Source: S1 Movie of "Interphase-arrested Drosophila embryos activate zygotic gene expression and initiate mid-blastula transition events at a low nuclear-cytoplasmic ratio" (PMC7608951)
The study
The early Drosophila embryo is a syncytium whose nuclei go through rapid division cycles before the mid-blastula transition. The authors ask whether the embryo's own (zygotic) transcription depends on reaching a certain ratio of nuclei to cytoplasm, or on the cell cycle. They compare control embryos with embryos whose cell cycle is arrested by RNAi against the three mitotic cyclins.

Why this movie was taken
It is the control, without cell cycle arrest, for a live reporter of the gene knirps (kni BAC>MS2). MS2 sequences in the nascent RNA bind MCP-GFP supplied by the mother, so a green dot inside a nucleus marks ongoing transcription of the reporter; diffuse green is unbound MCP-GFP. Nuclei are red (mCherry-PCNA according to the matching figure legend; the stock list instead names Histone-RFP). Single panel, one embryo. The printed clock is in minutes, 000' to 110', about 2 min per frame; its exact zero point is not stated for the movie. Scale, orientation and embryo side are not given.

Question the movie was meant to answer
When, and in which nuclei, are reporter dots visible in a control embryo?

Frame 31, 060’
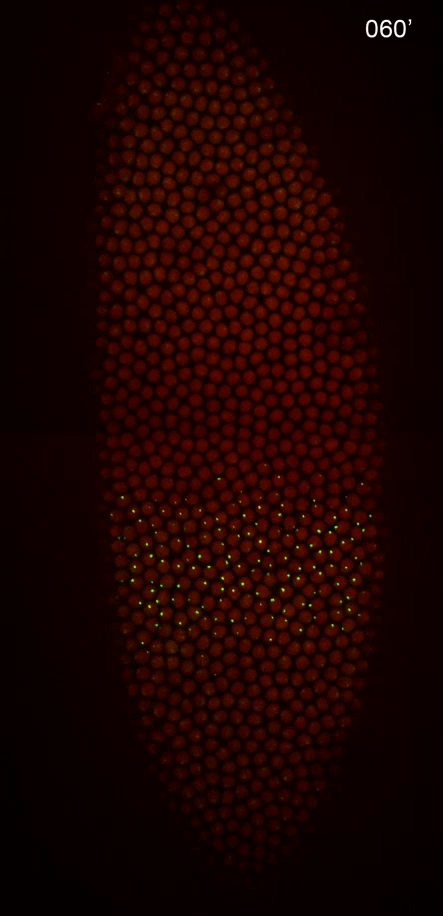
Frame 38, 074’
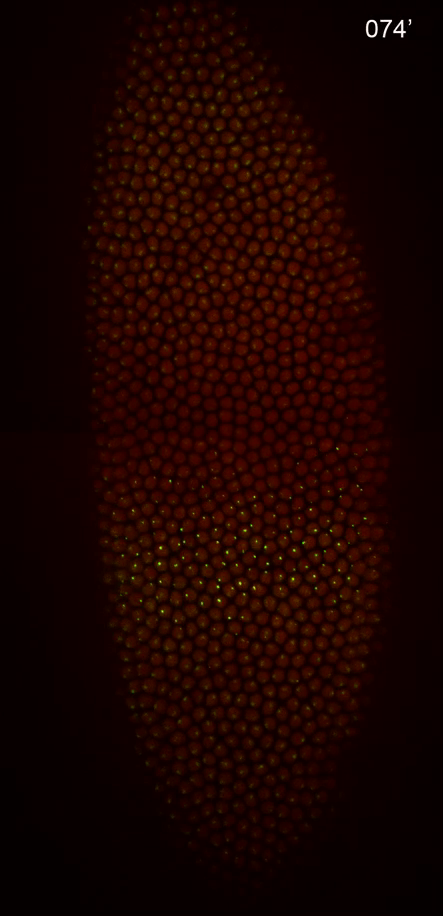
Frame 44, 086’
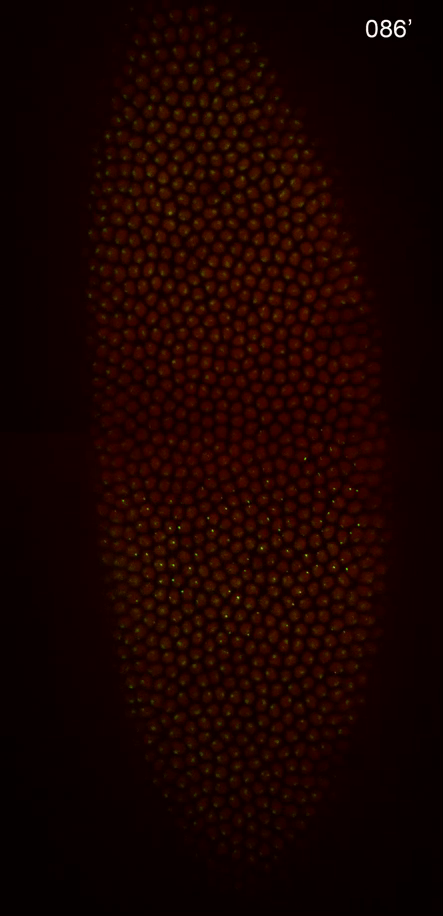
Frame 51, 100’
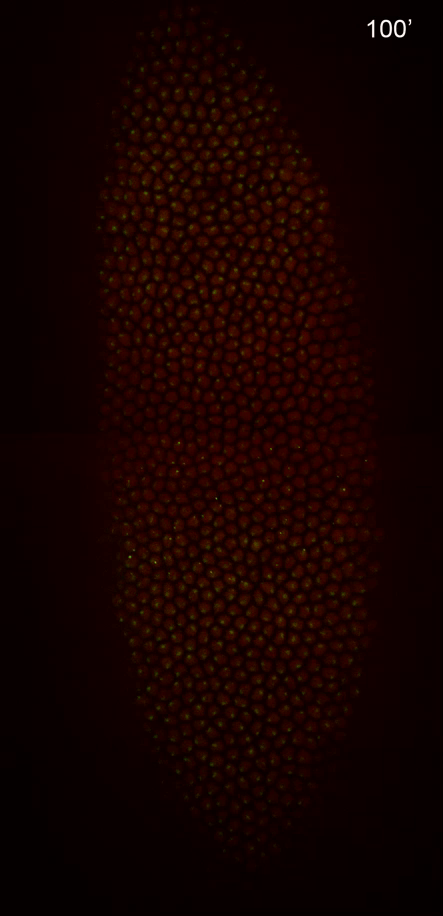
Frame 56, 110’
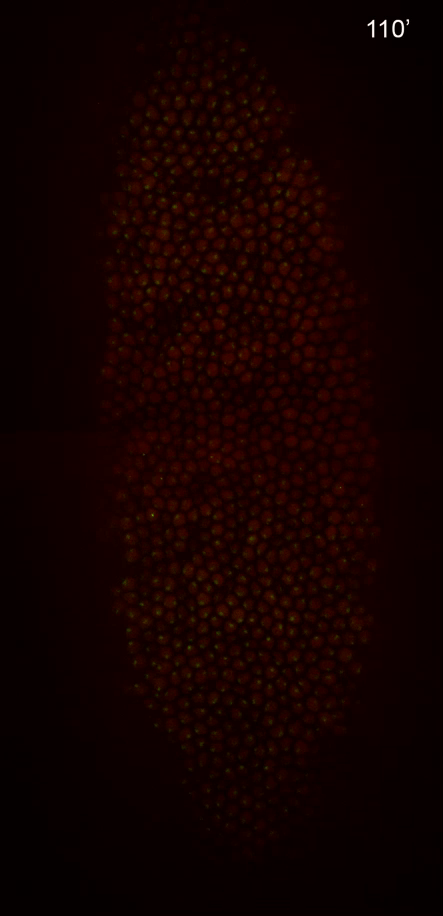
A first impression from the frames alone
Broad, usually single MCP-GFP foci emerge only after about 14 minutes of interphase and outlast knirps transcription. Seen: foci appear faintly from 056'–058', strengthen to about 070', are broader than reporter dots, often eccentric or at the nuclear rim, and persist to 110' while the band dies. None are evident in earlier interphases, the longest of which lasted about 14 minutes. Established: nucleoli and other nuclear bodies become organised around cycles 13–14. Inference: MCP-GFP may be reporting assembly of a nuclear body whose timing depends on interphase length or developmental stage, an unplanned readout relevant to the ratio-versus-cycle question. Weak reporter activity is not excluded.

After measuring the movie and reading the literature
A second, non-reporter green spot appears in nuclei
About 20 minutes into the long fourteenth interphase, most nuclei scored outside the reporter stripe gain a broad green spot that does not behave like reporter transcription, and similar spots appear in one embryo arrested two cycles earlier with about 30% as many nuclei; what the spots are is untested.

The tests that would settle identity cannot be run here: no embryo has MCP-GFP without MS2, and no nuclear-body marker was imaged. What follows separates what is seen from what is inferred.

In this control embryo a green dot is meant to signal knirps reporter transcription. The second population noticed by the first reader is real. In anterior nuclei, the fraction with a focus climbs from 0.05 at 58' to 0.68 at 64' and about 0.9 later; at 86', 222 of 266 carry one. The same measure finds knirps dots in 80% of band nuclei late in cycle 13. Half-rise is 60'-64' in well-lit anterior and posterior strips, so the apparent anterior lead is mostly illumination. The spots are about a third wider than bright knirps dots, wider still than equally dim ones, persist in 96% of frame links, and remain while bright band dots fall from 62 of 131 nuclei to 2 of 139.

They also occur in the arrested embryo. In its band, a bright dot with a separate dim focus rises from 1 of 828 nucleus-frames to 80 of 1,668, and the dim one is wider in 73 of 80. This argues that, in those nuclei, the focus is not the visible transcribing reporter. The S1 band gives almost no such pairs.

A body that holds MCP-GFP is the best reading, nucleolus first. Against certainty: low PCNA at foci is seen in S2 and not in S1; S2 nuclei often have two foci; the position within the nucleus is not beyond chance. Histone locus bodies are known in cycle 12 (PMC9667882) and satellites as several foci in early cycle 14 (PMC5963817), which makes both less likely, not excluded.

The proposed dependence on interphase length or stage is only partly supported. Absence in cycles 11-13 proves little, because interphase 13 ends near the age when foci are first traceable. The arrested embryo had about 235-250 segmented nuclei against 780-820, yet formed foci, so cycle-14 density was not needed there. Half-rise came about 37-46 minutes after its last mitosis against 18-22 in the control, and about 42-53 against 60-64 from the end of interphase 11. One embryo each, with different frame intervals and displays, cannot establish a rule.

The paper does not mention these foci; Fig 5 leaves such nuclei grey. Ten searches found no report, but they cover only openly licensed titles and abstracts, and specialists may know this as MCP background. Practical point: in these movies, not every late MCP-GFP focus should be scored as transcription.

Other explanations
Ectopic reporter transcription, 0.10. For: MS2 is in every nucleus; no MS2-free control; a second homologue could give a second spot. Against: ubiquity, width at matched brightness, dim focus wider in 73 of 80 paired cases, persistence while band dots fade.
Histone locus body (0.15, within the 0.83). For: one or two per nucleus, dominant later in interphase (PMC9667882); two foci in 14 of 74 S2 nuclei. Against: that paper sees them in cycle 12, these foci were not seen in cycles 11-13.
Heterochromatin cluster (0.12, within the 0.83). For: PCNA is excluded from satellites before replication (PMC5963817); low red in S2. Against: described as distinct foci in early cycle 14 that merge into a chromocentre by cycle 15; onset in the arrested embryo is unexplained.
MCP-GFP aggregate, 0.05. For: no MS2-free control. Against: regular onset and mostly one per nucleus.
Optical artefact, 0.02. Red bleed-through: red falls while green rises. Nuclear elongation or depth: S2 nuclear area is flat, about 420-450 px from 54' to 105', while foci appear; S1 area does fall (76 to 64 px), so depth sampling is excluded only by S2. Bleaching and saturation do not create new dim foci. The weak middle lies at the dim tile seam.

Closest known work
Nearest opened: PMC9667882 (by keyword), live RNAPII and MCP imaging in early embryos. Same: one or two large nuclear bodies (histone locus bodies) besides gene foci, dominant later in interphase. Differs: seen with RNAPII in cycle 12; its MCP foci are reporter transcription. Left as new: broad MCP-GFP foci outside the reporter domain in cycle 14 and in an arrested cycle-12 embryo, and their timing.
PMC5963817 (opened by keyword): Rif1 satellite foci in cycle 14, PCNA holes, chromocentre in cycle 15. Differs in marker, number, time course.
PMC7982776 (opened by keyword): MS2/MCP protocol; unbound MCP-GFP background is subtracted; no broad foci in the passages returned.
PMC10817092 (opened by keyword): positively charged stretches drive nucleolar accumulation; no MCP.
PMC12678481 (opened by keyword): no match for nucleolus, histone locus or chromocentre.
PMC3388055 (not opened; abstract): C. elegans nucleoli appear when zygotic transcription starts.
Drosophila nucleolus-assembly work recalled from memory (Falahati and Wieschaus) was searched and not returned; a lead only.

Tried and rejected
Rejected as causes: red bleed-through, bleaching, saturation, elongation (the last by S2 only). Anterior-first onset: not supported by the strip test. Rim location: not beyond chance. Apical or basal placement: weak trends in two S1 regions (rho 0.14, 0.15), none posterior or in S2; undecided. Dual foci in the S1 band: only 0-2 nuclei per frame, so S1 does not supply the separation evidence. Red depletion as proof of a nucleolus: seen in S2, absent in S1. A strictly single focus: fails in S2 (14 of 74 with two).

